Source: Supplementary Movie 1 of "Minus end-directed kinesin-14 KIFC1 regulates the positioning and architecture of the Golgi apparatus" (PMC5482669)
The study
The authors ask whether KIFC1, a microtubule motor with an N-terminal tail, a coiled-coil stalk and a C-terminal motor domain, has a role at the Golgi of cultured human cells. They express EGFP-tagged full-length protein or fragments, and also reduce or remove KIFC1.

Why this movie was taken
It belongs to a series comparing the location and movement of full-length KIFC1 and its fragments in living cells. HEK293T cells were transiently transfected and imaged about 24 h later at 37°C on a confocal microscope (63× oil objective). Green is the KIFC1-EGFP fusion; brightness varies with expression level. No other structure is labelled. Single panel, 60 frames, 1 s apart, about 1 min, played at 15 frames/s. No scale bar.

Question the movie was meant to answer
Where is the tagged protein in living cells, and does it move over one minute?

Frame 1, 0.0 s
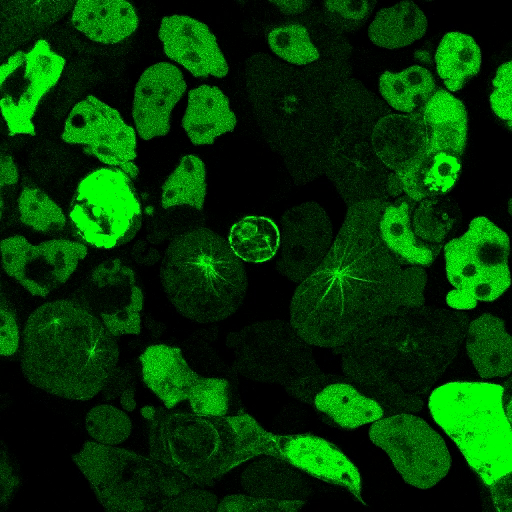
KIFC1 is a kinesin-14, a motor that walks toward microtubule minus ends. Its tail carries a second microtubule-binding site and a nuclear localisation signal. In HeLa cells it stays nuclear throughout interphase, as its frog homologue does through importins and Ran [PMC4467423], although another study found it spread through interphase cells outside S phase [PMC6534603]. After nuclear envelope breakdown it crosslinks and slides microtubules, helping to focus spindle poles and cluster centrosomes. The authors ask whether it also works at the Golgi; this movie tests where the tagged protein sits and whether it moves within a minute.

Most transfected HEK293T cells here are probably in interphase and hold KIFC1-EGFP in their nuclei, which fill with signal except for the dark nucleoli. A few large cells instead have dim protein throughout, none concentrated in a nucleus, and bright asters: one rounded cell has two well-separated asters, while another rounded cell and an elongated one have a single aster each. The rounded cells are probably mitotic, with released KIFC1 binding microtubules around the poles, where minus ends gather; the stage of the elongated cell is less certain. One cell has filaments curving around a dim nucleus, and a small round cell has a bright rim and internal strands, perhaps microtubules bundled by excess protein. Faint central foci in weak expressers could be centrosomal or Golgi-associated; without a marker this is open. In the companion movie of KIFC1 without its motor domain, an aster and filaments are labelled too, so binding alone does not show that the motor is working.

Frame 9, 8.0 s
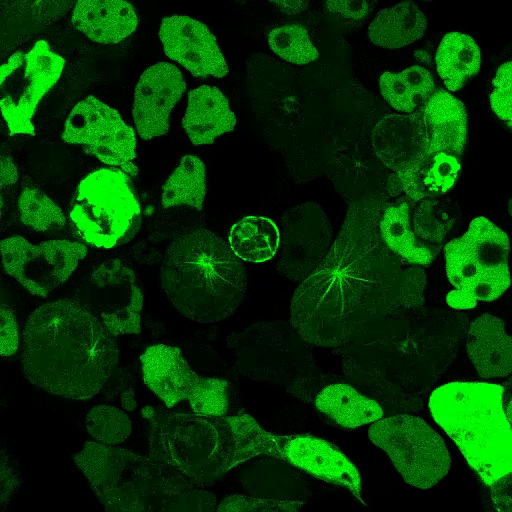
KIFC1-EGFP stays where it was: over 8 s interphase nuclei keep their signal around the same dark nucleoli, with no visible export, and the asters hold their position and main rays. The two asters sharing one cell neither approach nor separate visibly. The faintest cytoplasm looks smoother and darker, but this is probably compression and not loss of protein.

This stability is informative but limited. In purified systems single human KIFC1 dimers mostly diffuse back and forth on microtubules, and only clusters formed with free tubulin walk steadily, at about 0.15 µm/s [PMC6037785]. Even those would cover little more than 1 µm in 8 s, so an established pattern might hardly shift. Steady rays can also hide molecules binding and leaving continuously. Spindle microtubules not attached to kinetochores turned over with a half-life near 11 s in one study of cultured cells [PMC8657032], so the lasting rays may be bundles crosslinked by excess KIFC1, though 8 s is too short to tell.

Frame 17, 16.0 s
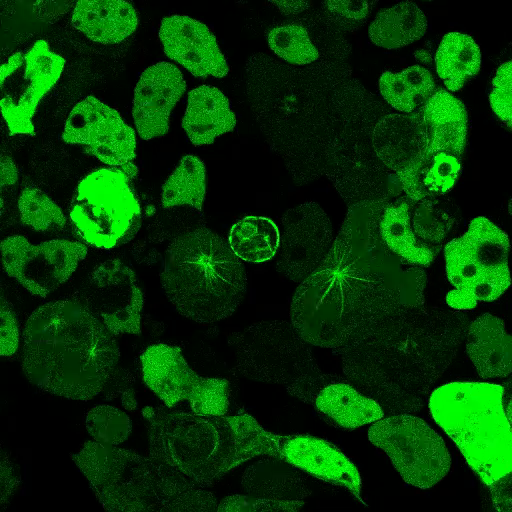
KIFC1-EGFP keeps the same distribution for another 8 s, so both the nuclear and the microtubule-bound pools look steady on this timescale. Interphase nuclei stay filled around the same nucleoli. The asters hold their centres, and the paired asters keep their spacing. The main rays keep their directions, while small differences in the faintest rays are no larger than frame-to-frame noise.

The longest rays of the single asters have now lasted 16 s, which slightly favours bundled or otherwise stabilised microtubules. It is still no proof, because a bundle can outlive its individual microtubules and some single ones also last this long. The filaments curving around the dim nucleus, and the rim and strands of the small round cell, also persist, as expected if excess KIFC1 crosslinks them. That small cell could equally be unhealthy or dying. No labelled particle can be followed along a ray, so directed transport remains unshown.

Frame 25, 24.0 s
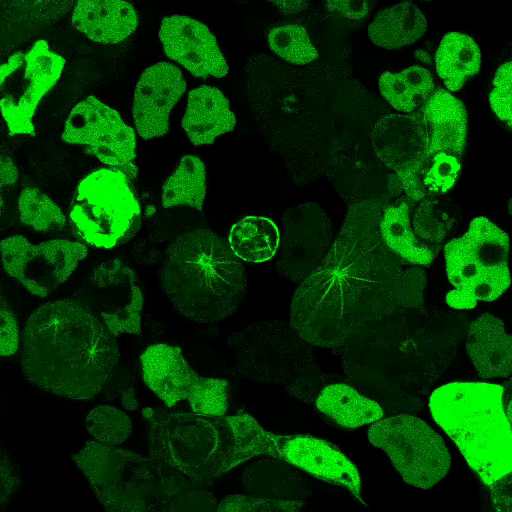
KIFC1-EGFP does not visibly redistribute over these 8 s. Nuclei stay filled around the same nucleoli, the asters keep their centres and main rays, and the paired asters keep their spacing, so no net sliding or pole movement shows. After 24 s, the lasting rays fit bundled or stabilised microtubules a little better. Still, a steady pattern only means that binding and release balance; photobleaching a patch and timing its recovery would be needed to measure exchange.

The weak expressers deserve a closer look. Their central foci also stay in place, and the clearest is a small cluster of short strands, roughly a third as wide as neighbouring nuclei. That is larger than a centrosome core, so it could be minus-end-rich microtubules around a centrosome or Golgi membrane nearby, which often sits in the same place. Its fine shape varies, but the signal is too weak to call that remodelling, and only a Golgi or centrosome marker could decide.

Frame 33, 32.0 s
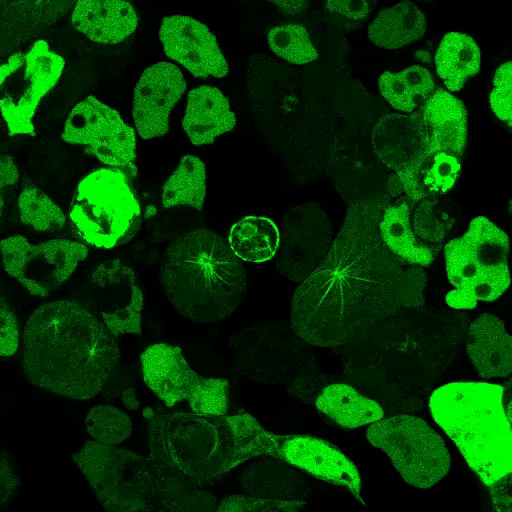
The single aster in the rounded cell turns slightly within its cell, by about 3° since roughly 20 s, while its centre stays in place. Its rays swing together in the same sense, and the ray toward the nearby cell edge tilts most and curves. Microtubules pushing or pulling on the cell edge could twist an aster like this, but a small movement of the whole cell cannot be excluded. KIFC1-EGFP itself shows no net transport between compartments: interphase nuclei hold their signal around the same nucleoli, and the paired asters neither close up nor separate.

The aster in the elongated cell is slowly losing signal, now about 9% below its start, while nuclei are unchanged. General bleaching is therefore an unlikely explanation; loss of bound protein or slight movement out of the optical section would fit. One bean-shaped labelled body, probably a nucleus, is also extending slowly at one end.

The brightest cells need separate caution. One large round cell keeps the same irregular dark clefts, possibly nucleoli or chromatin that excludes the protein. Its signal looks saturated, so movement within the bright region could go unseen; its apparent stillness does not show that KIFC1 is immobile there.

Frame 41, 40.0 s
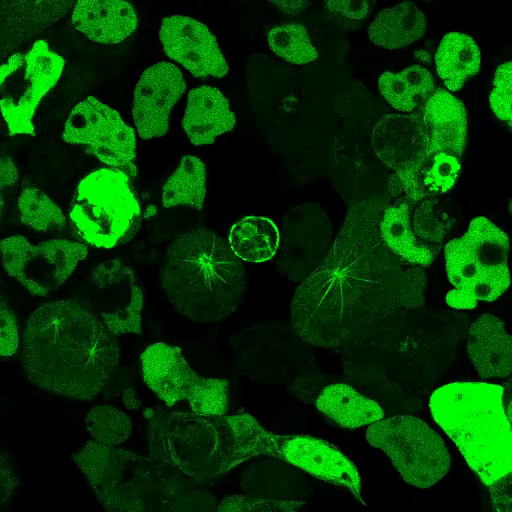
KIFC1-EGFP does not gather at any aster centre by 40 s. The aster in the elongated cell instead keeps dimming, to about 88% of its starting signal, and the single aster in the rounded cell stays near its starting brightness and has nearly stopped turning. Clusters walking at the 0.15 µm/s seen in purified systems could have covered about 6 µm by now, so the lack of visible inward flow or brightening is more informative. It does not show that the motor is inactive: single human KIFC1 dimers mostly diffuse without sustained runs [PMC6037785], and an aster that has already reached balance would gain no more signal.

Nuclei keep their signal around the same nucleoli, and the paired asters keep their spacing. If they are spindle poles, KIFC1's inward sliding may be balanced by outward kinesin-5 force, as proposed in some cancer cells but not found in RPE-1 cells [PMC9393730]; neither force is measured here.

In the small round cell, rim and inner strands both hold their arrangement, which suits a stiff crosslinked shell but would also suit a dying cell.

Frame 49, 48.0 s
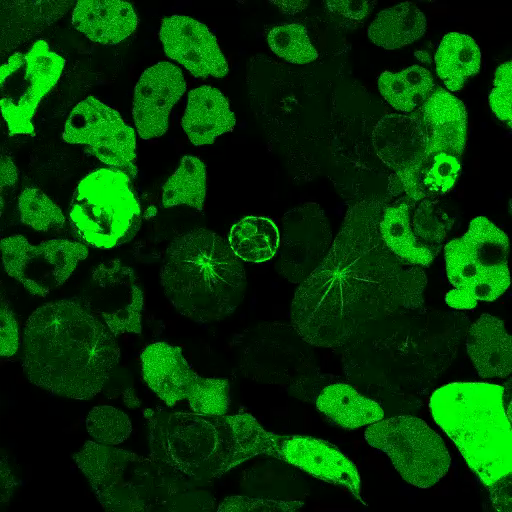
The microtubule-bound pool of KIFC1-EGFP is shrinking in places while the nuclear pool is not. By 48 s the aster in the elongated cell has lost about 15% of its starting signal, one of the paired asters about 7% and the weak expressers' foci about 10%, while nuclei stay within a few per cent. Uniform bleaching should have dimmed the nuclei too. Protein may be leaving these arrays, or the arrays may be drifting slightly out of the optical section; the aster in the rounded cell keeps nearly all its signal, so this is not a change shared by the whole field.

The thickest rays last, and the paired asters keep their spacing. In the rounded cell the longest curved ray now reaches almost a fifth less far than at the start, through shortening of its microtubules or its tip leaving the section. The small round cell keeps its strands and rim.

The clearest weak expresser's focus consists of two bright patches with a thin strand leading away, present since the start, so it could be a small microtubule array, although its signal is close to noise. Not every bright body is clearly a nucleus: a few cells carry signal around a large dark centre, which could be cytoplasmic protein surrounding a nucleus that excludes it, or a vacuole.

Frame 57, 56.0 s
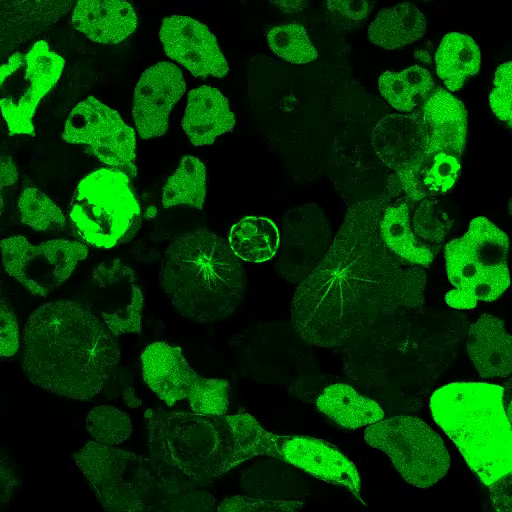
KIFC1-EGFP ends the movie in the same places, but the amount on some arrays has fallen. The aster in the elongated cell has levelled off about 15% below its start, and one of the paired asters has slipped to about 11% below. Interphase nuclei remain filled, which fits import and retention balancing loss. The thickest rays have now lasted nearly a minute, several times the half-life reported for non-kinetochore spindle microtubules, which favours crosslinked or otherwise stabilised bundles, though exchange of individual molecules remains invisible.

The paired asters have neither closed up nor separated, the aster in the rounded cell keeps its slightly turned orientation, and the small round cell's strands and rim are unchanged. The bean-shaped body goes on extending at one end.

The clearest weak expresser's focus keeps its two patches and thin strand, so a small microtubule array remains possible. Golgi association stays open, and the movie alone cannot distinguish motor-driven accumulation from tail binding.

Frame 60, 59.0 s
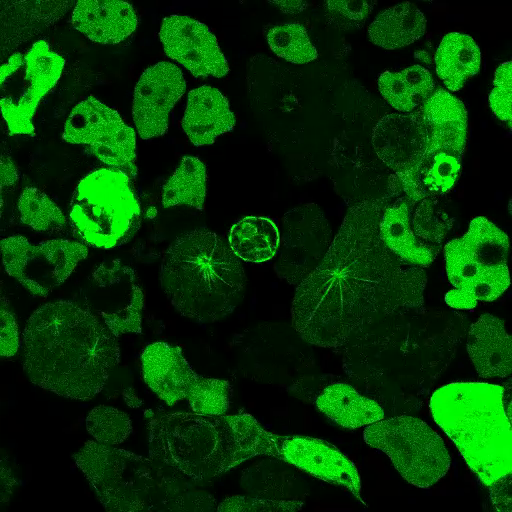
KIFC1-EGFP does not visibly redistribute in the last 3 s. Nuclei stay filled around the same nucleoli, and all the asters keep their centres and main rays. Small differences in thin rays and in the small round cell's strands are no larger than the flicker between neighbouring frames.

Over the minute, the movie places the protein in two pools: most of it fills interphase nuclei, and in fewer cells it decorates asters and filaments. Nuclear import and retention probably maintain the first, whose brightness hardly changed. Microtubule binding, perhaps with crosslinking by excess protein, maintains the second, which kept its layout but lost 10 to 15% of its signal on some asters and weak foci. Neither pool visibly feeds the other, and no particle could be followed along a ray. Steady averages can still hide rapid exchange, and 1 s sampling could miss brief motor runs. A Golgi pool remains untested without a marker.

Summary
KIFC1 is a minus-end-directed microtubule motor with a second microtubule-binding site in its tail. From other work, import through its localisation signal keeps it in interphase nuclei, and it acts on spindles after nuclear envelope breakdown. At 0 s, KIFC1-EGFP fills most labelled nuclei except their nucleoli. In fewer cells, which lack a bright nucleus, it decorates asters or filaments, as expected if only protein outside the nucleus reaches cytoplasmic microtubules.

Both pools persist to 59 s, but not equally. Nuclei hold their brightness within about 2%, whereas the aster in the elongated cell loses about 15%, one of the paired asters about 11%, and the weak foci about 10%. Uniform bleaching would have dimmed the nuclei too, so bound protein is leaving or these arrays drift out of the optical section. The aster in the rounded cell keeps its brightness and turns by about 3° between roughly 20 and 36 s.

The paired asters keep their spacing within about 2%, and the thickest rays last, while thin rays vary. Crosslinking by excess protein probably stabilises these arrays. The small round cell keeps its strands and rim. One bean-shaped labelled body, probably a nucleus, slowly extends at one end.

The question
The movie answers this partly. Location is clear at 0 s and the same at 59 s: mostly nuclear, with asters and filaments in some cells. Faint central foci could be centrosomal or Golgi-associated, but no marker identifies them.

Movement is less clear. The frames show no net transfer between compartments, no gathering at aster centres and no particle that can be followed along a ray. The slight turning of one aster is movement of the array, not of motors along it. Molecules may still exchange rapidly or make runs shorter than the 1 s interval. The supplement's legends and file order identify this movie as full-length KIFC1. The companion movies help to place it: protein lacking the motor domain also labels nuclei, an aster and filaments, the tail alone is mainly nuclear, and protein lacking the tail stays out of most nuclei. The tail thus appears to drive nuclear location, and the motor domain is not required for microtubule labelling.

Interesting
1. Two cells have a single aster, while one has two. Excess KIFC1 could pull poles together or prevent their separation, but in HeLa cells moderate excess gave slightly elongated, tapered spindles, and extra asters without centrosomes formed when free tubulin was raised [PMC6037785]. The second pole may also lie out of focus, and the elongated cell may be in interphase. Confidence is low. Z-stacks with centrosome and DNA markers, across expression levels and with a motor-dead mutant, would test this.

2. Thick aster rays last 59 s, against a half-life near 11 s reported for non-kinetochore spindle microtubules [PMC8657032], yet some asters lose signal meanwhile. KIFC1 may bundle or stabilise the microtubules while itself unbinding. Persistence and dimming are clear, their causes only moderately likely or open. Z-stacks over time, and photobleaching KIFC1 and tubulin separately in full-length and ΔC cells, would separate motor exchange, microtubule turnover and focus.

3. The bean-shaped body extends steadily at one end from 0 to 59 s, by about 6% of its length, while its other end stays nearly fixed. Cytoskeletal forces or cell movement could deform a nucleus this way. The extension is fairly certain; the cause and any link to KIFC1 are unknown. Longer imaging with DNA and membrane markers, including untransfected cells, would help.

